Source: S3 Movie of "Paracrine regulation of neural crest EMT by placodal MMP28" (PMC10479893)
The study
The authors use Xenopus laevis embryos to ask whether the secreted metalloproteinase MMP28 has a role in epithelial-mesenchymal transition and migration of cephalic neural crest cells. They reduce MMP28 with morpholinos and add back chosen mRNAs.

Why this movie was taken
It compares cell behaviour outside the embryo in four conditions. Neural crest was dissected from injected stage 18 embryos, cut into small pieces and plated on fibronectin-coated dishes. Each labelled panel shows one explant: top left, control morpholino (CMO); top right, splice-blocking MMP28 morpholino (MMP28-MOspl); bottom left, MMP28-MOspl plus twist mRNA (a transcription factor); bottom right, MMP28-MOspl plus cadherin-11 mRNA (cad11, a cell adhesion molecule). The images are greyscale and appear to be transmitted light, with no fluorescent marker mentioned. 10× objective, one image every 3 min, 7.5 h in total, 150 frames. No clock or scale bar is printed.

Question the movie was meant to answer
How do explant area, cell shape and cell movement change over time in each condition, and does adding twist or cadherin-11 mRNA to MMP28-morpholino cells make any difference?

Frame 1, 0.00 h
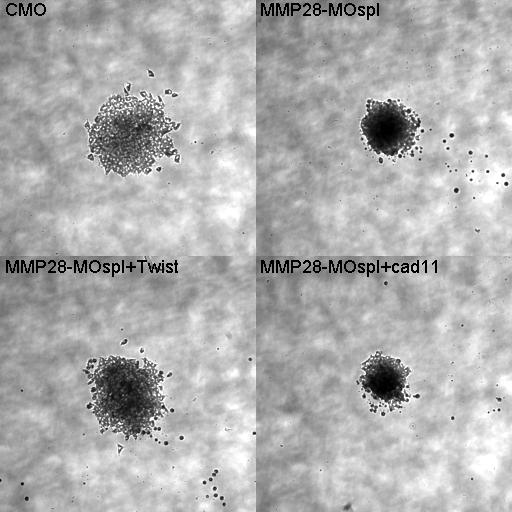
Cephalic neural crest cells begin as a cohesive tissue and, through EMT, loosen their contacts, grip matrix and migrate. On fibronectin, Xenopus crest cells are known to attach through integrins, flatten with Rac-driven protrusions, and disperse as colliding cells repel one another. Twist helps drive the EMT programme; cadherin-11 is known from other work to support protrusions and adhesion in these cells. The experiment asks whether crest short of the secreted protease MMP28 can still do this, and whether either factor compensates.

The explants already differ, so some spreading probably preceded recording. Control cells have thinned into a broad, translucent sheet in which individual cells are resolved, and a few angular cells have separated from its edge. MMP28-morpholino cells remain piled in a compact mound, its opaque core reflecting thick, yolky tissue, with mostly rounded cells at the rim. With twist, the explant is broad and intermediate in thickness; some edge cells are still round, but one detached cell is flat and triangular, a sign of substrate adhesion. With cadherin-11, the cells still form a small, dense mound with a looser fringe. Because initial piece size may vary, and each condition has one explant, later change will be more informative than present area.

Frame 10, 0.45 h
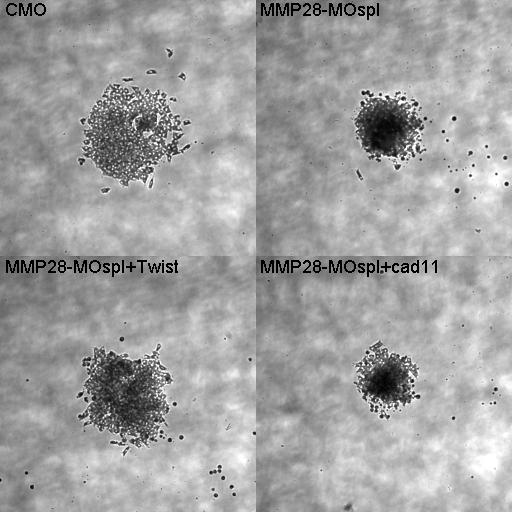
All four explants are converting a piled-up tissue into a thinner one, as cells at the base grip fibronectin and make room for those above; in each, the core clears as the footprint widens. Control cells are furthest along. Their detached cells travel outward while switching between angular and elongated shapes, and new ones leave the opposite rim. Inside the sheet, cells part around a small thick clump, opening a gap that widens by the end, probably because outward traction pulls apart weakened contacts.

MMP28-morpholino cells do spread, so the compact mound was not a fixed arrest. One cell leaves and elongates as it moves off, although most rim cells remain rounded. Twist-expressing cells thin more evenly and send short, angular extensions from the edge, but few migrate away. With cadherin-11, the fringe broadens and some rim cells become angular, around a still dense core. Rescue cannot yet be separated from differences in starting size or attachment time.

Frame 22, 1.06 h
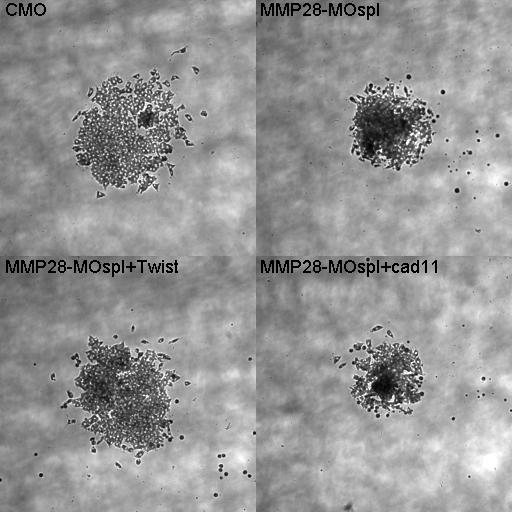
Cell spreading and lasting cell release are now starting to come apart. Control cells loosen their hold on one another: the sheet's edge breaks into notches and small groups, single angular cells leave around much of it, and the farthest one stretches out behind a thin tail, as a polarised migrating cell would.

MMP28-morpholino cells keep flattening, and one side thins into a loose mesh with gaps. They can also let go and crawl: a second cell leaves the rim at about 0.5 h and elongates beside the earlier one, but the first returns and rounds up at the rim by about 0.76 h and the second rejoins by about 0.96 h. Migration is therefore possible, but release is quickly reversed, so almost no flattened cell stays apart.

Twist-expressing cells now detach on several sides as spindle or angular cells, and from about 0.76 h small gaps open inside the thinning explant, then partly close again, suggesting weaker cohesion or greater traction. With cadherin-11, gaps surround the shrinking dense core and a few flat, elongated cells leave, though many rim cells stay round. Both additions look consistent with partially restored dispersal, but single explants and uneven starting thickness keep this tentative.

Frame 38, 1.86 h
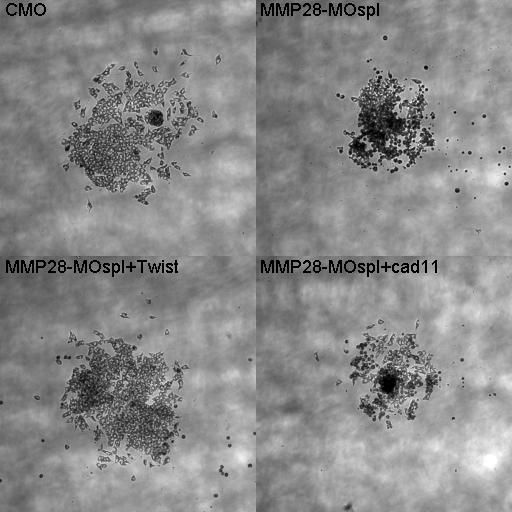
Losing contacts and keeping a grip on fibronectin now look like separable steps. In control crest, one half of the sheet breaks into flat, angular single cells and short chains, while the other half remains packed, so dispersal probably spreads inward from cells with free space. The thick clump left behind rounds into a ball, as cells more strongly attached to one another than to the substrate would.

MMP28-morpholino cells are still spreading as they come apart: their footprint grows by about 14% between 1.0 and 1.8 h, close to the control's 17%, flat angular cells line the rim until about 1.7 h, and a translucent sheet persists on one side. Many others then round up into beaded strings where contacts have opened. They seem to lose a grip they had gained, through failing adhesion or poor health.

Twist-expressing cells keep a broad sheet, but its gaps widen and detached cells move farther out. With cadherin-11, the core also compacts while surrounding cells split into islands; many flatten and the fringe expands, though round clusters persist. A focus shift near 1.4 h makes finer shape comparisons uncertain.

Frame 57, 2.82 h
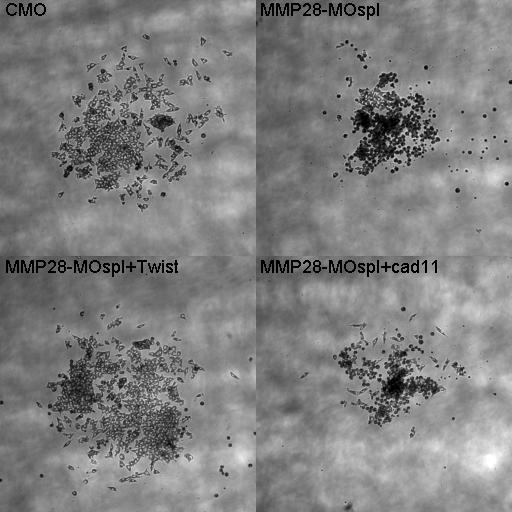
Dispersal now reaches the cores of the control and twist explants, while many cells in the other two lose the flat shape they had. In the control, the formerly packed half breaks into islands and flat single cells. The rounded clump stretches into an angular patch from about 2.5 h, so its poor grip was temporary: cells at its base probably regained traction on fibronectin.

MMP28-morpholino cells round up into grape-like clusters; the translucent sheet on one side shrinks but is still present. A few cells leave as a loose string, so motility is not abolished, yet neighbours hold their positions longer than in the other explants. Loosened contacts alone do not produce effective dispersal.

Twist-expressing cells change most, covering about 30% more substrate in an hour. Internal gaps multiply and join, one clump becomes isolated by about 2.3 h, and spindle-shaped cells move out on several sides, though two dense lobes persist.

With cadherin-11, the compact core opens into irregular arms and long, thin cells leave, but most of the flat cells between core and rim become round and beaded. They still change places readily, so shape is failing before movement does; a flat, mobile minority may reflect uneven mRNA inheritance.

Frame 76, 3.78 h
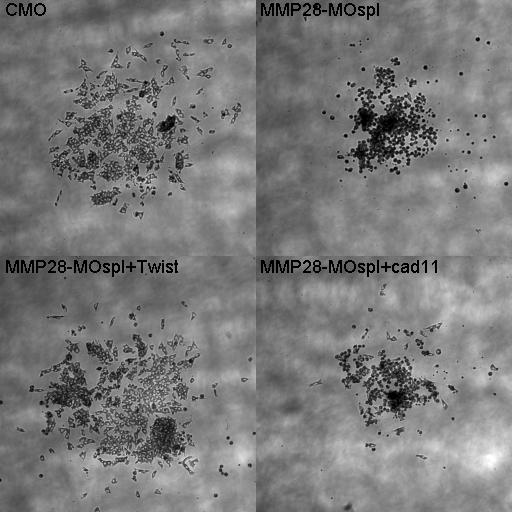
Cohesion keeps failing in most of the tissue, but only well-spread cells turn that release into dispersal. In control crest, the last broad packed region splits into islands by about 3.5 h, while angular and elongated cells occupy the surrounding space. The isolated clump lengthens and compacts again without dispersing, so the recovered traction I proposed was at most transient.

MMP28-morpholino cells complete their rounding: the last translucent patch turns into round cells by about 3.3 h, a beaded projection extends from it, and the footprint stops growing. Neighbours increasingly hold the same positions for many minutes, consistent with lost substrate engagement or failing viability.

Twist-expressing cells continue to disperse: one dense lobe fragments and spindle cells spread farther outward. The other lobe compacts into a sharply bounded block, suggesting that its cell contacts still outweigh traction.

With cadherin-11, the side arms fragment and a few flat cells leave, one pair travelling well beyond the rim. Most cells are now round near the core, but unlike the morpholino-alone cells they go on shuffling among one another. Cadherin-11 has so far preserved movement in many cells but a flat, migratory shape in only a subset.

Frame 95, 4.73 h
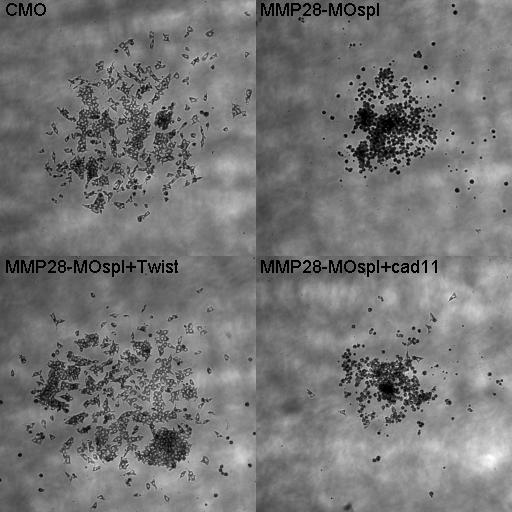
Crest cells with good traction are now opening space inside the population as well as at its edge. In control crest, the remaining islands pull into narrow strips and short chains separated by wide lanes, while angular cells move farther out. Cells joining and leaving groups would fit transient contacts followed by repulsion, though individual collisions cannot be followed securely here.

Twist-expressing cells show the clearest change. One dense lobe shrinks to a strip as cells leave it, and the thinner sheet becomes a network of small groups. The sharply bounded block broadens from about 4.2 h until its cells are resolvable, then rounds up while still cohesive. My view that its contacts outweighed traction was therefore too static: its cells probably gain grip but still hold together.

MMP28-morpholino cells stay round and almost stop exchanging places. A small cluster moves away without flattening, so drift or weak attachment could explain it. With cadherin-11, most cells are round near the core and slow less than in the morpholino alone, while a few flat cells travel outward. One migrant far from the rim rounds up at about 4.1 h, becomes two-lobed near 4.4 h and starts to spread again, probably a mitosis, so at least that cell is healthy.

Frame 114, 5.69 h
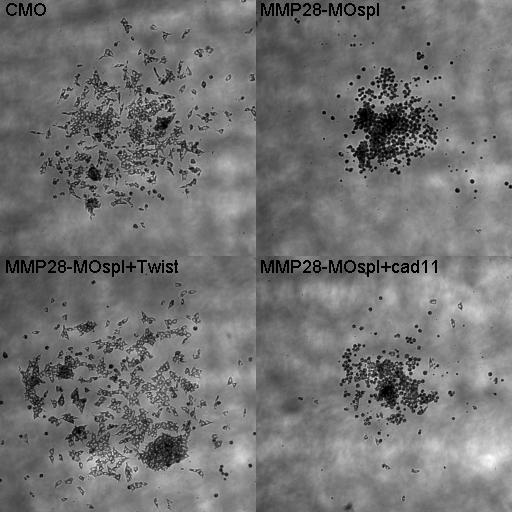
Well-spread crest cells are now rearranging as well as slowly expanding, which shows that their contacts are reversible. In control crest, the narrow strips break up and cells regroup into differently oriented islands, while the footprint grows by only about a tenth. Two clumps remain compact, and from about 5 h an island at the rim pulls together into a third. Xenopus crest cells are known to attract one another through C3a, which counters dispersal by contact repulsion [PMC3272547], so this balance could explain regrouping, though neither signal is visible here.

Twist-expressing cells behave similarly, their footprint growing by about 15%. The remnant of one dense lobe moves outward and opens into a jagged band, chains extend from the opposite side, and small dense knots form among the islands. The large block loses most of its bridges to neighbouring cells and tightens its border without dispersing, so cohesion still prevails there.

MMP28-morpholino cells stay round and nearly fixed in place, so time alone is not restoring spreading. With cadherin-11, the cell that had rounded and split separates into two by about 5.0 h, supporting a division, and scattered flat cells keep moving. Around the core, however, the round cells are now slowing too, as the morpholino-alone cells did about two hours earlier.

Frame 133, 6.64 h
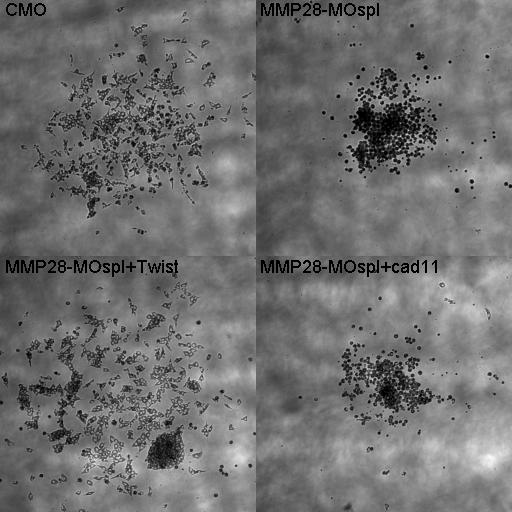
Compact groups of crest cells are still exchanging members with the dispersed population, so cohesion is a changing state rather than a fixed leftover of the explant. In control crest, the long-lived isolated clump falls apart by about 6.3 h, but many of its cells come out small, dark and round and stay among the flat ones; they may be less adhesive or unhealthy. Another clump opens into an irregular patch, and the third stays compact at the rim. The overall footprint barely grows, while flat, elongated cells keep moving at its edge.

Twist-expressing cells turn over similarly. A dense knot unpacks into a long strand by about 6.1 h, then links to the fragmenting outer band; another loosens while a new one forms nearby. The large block instead narrows and thickens into an angular mass, probably because contractile tension across intact contacts exceeds its grip on fibronectin.

MMP28-morpholino cells stay round and almost fixed. With cadherin-11, the beaded mass becomes nearly as still, and the two daughters of the earlier probable division round up and stop by about 6.1 h. Three flat cells well outside the rim remain active. Cadherin-11 has therefore delayed the arrest in most cells rather than prevented it, and its rescue remains clearly weaker than twist's in these single explants.

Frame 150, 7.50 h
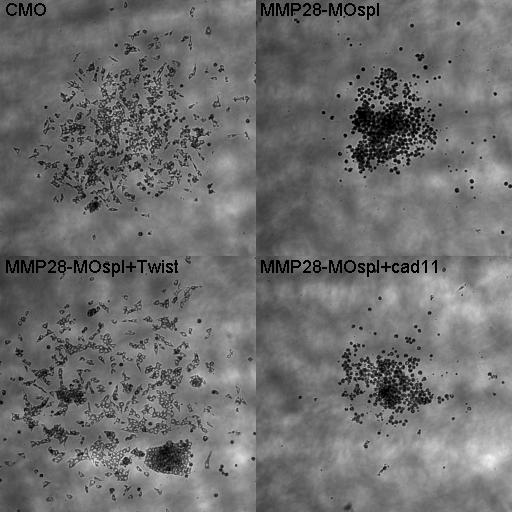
Crest dispersal has settled into a steady turnover of contacts, and the conditions stay clearly separated to the end. Control cells break most remaining islands into small groups and angular or spindle-shaped singles over almost the same footprint, with one small knot left at the rim. A minority inside the field are round and dark, so rounding is not confined to the morpholino conditions.

Twist-expressing cells keep exchanging neighbours. The long strand breaks up by about 7.05 h, part of it gathering into a dense knot, and a small cluster near the opposite edge, free of its neighbours by about 7.0 h, tightens into a ball by the end. The large block changes from tall and angular to broad, with individual cells resolvable along its margin. My emphasis on contraction overcoming grip was too one-sided: its cells probably pull on fibronectin while staying cohesive.

MMP28-morpholino cells remain round and nearly fixed. With cadherin-11, the beaded mass is now almost as motionless; a few flat cells still move and elongate, and one leaves the field. In these single explants, twist restores spreading and motility broadly, whereas lasting migration with cadherin-11 is seen only in a minority; poor viability or unequal mRNA delivery remains possible.

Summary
Cephalic neural crest disperses when its cells weaken their mutual contacts while gripping fibronectin, flattening and pulling outward. Control cells already form a thin sheet at 0 h, release angular cells by 1.06 h, split into islands by 3.78 h and become mostly small groups and single cells by 7.50 h. Their contacts stay reversible: from about 4.7 h cells regroup while the footprint grows only by a further quarter.

MMP28-morpholino cells begin as a thick mound and spread to about three times their starting footprint by 2.8 h, with flat cells at the rim until about 1.7 h. They then round up, stop expanding, and between about 3 and 5 h nearly stop moving. Losing cohesion is therefore not enough for dispersal.

Twist-expressing cells open gaps from about 0.76 h and form a network of flat, motile cells that keeps widening and ends about 30% larger than the control's, although one block remains cohesive. Cadherin-11-expressing cells flatten widely near 1.9 h and send out migrants from 1.06 h, but most round up by about 3 h and come nearly to rest some two hours after the morpholino-alone cells.

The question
The movie answers this partly. From a start half the control's size, the MMP28-morpholino explant gains area at least as fast in proportion until 2.8 h (about 3.0-fold, against 2.3-fold in a control that had already flattened), then gains none while the control grows another 50%. Its defect here is in keeping cells spread and moving (2.8–7.50 h) more than in starting. Twist makes a clear difference: area grows 4.7-fold overall (control 3.6-fold), and flat shapes and movement persist to the end, apart from the cohesive block. Cadherin-11 makes a smaller, mainly temporary difference: area stops at about threefold, as in the morpholino alone, but movement lasts longer and a few cells migrate to the end. With one explant per condition, unequal starting size and thickness, cells leaving the field, no viability marker and no morpholino panel with neutral mRNA, the movie shows neither how reproducible these effects are nor how they arise.

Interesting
First, MMP28-morpholino cells spread, round up while separating, and then become motionless. They may fail to maintain matrix adhesion, or they may be dying. In the paper's S1 and S2 movies, explants with another MMP28 morpholino (MOatg) stay as mounds or slowly spreading sheets and do not turn wholesale into fixed round cells, so this ending may be particular to this explant. Viability dyes, active-integrin and paxillin staining, and replating on fresh fibronectin would help.

Second, the twist explant keeps one dense block that changes shape without dispersing while its neighbours scatter. It may hold cells with little twist mRNA, contaminating epithelium, or cells retaining E-cadherin, which is known to block crest dispersion [PMC4552721]. I am confident it persists, not why. A co-injected lineage tracer, with Sox10 and E-cadherin staining, could distinguish these.

Third, cadherin-11 seems to postpone the arrest by about two hours, and one migrant probably divides (4.1–5.0 h) before its daughters round up too. Cadherin-11 supports focal adhesions on fibronectin in these cells [PMC4786774], so it might prolong adhesion; slower dying would look the same. The delay is measured in one explant, the mechanism a guess. Several explants with tracked cells, a viability dye and a cadherin-11 mutant unable to support substrate adhesion would test it.

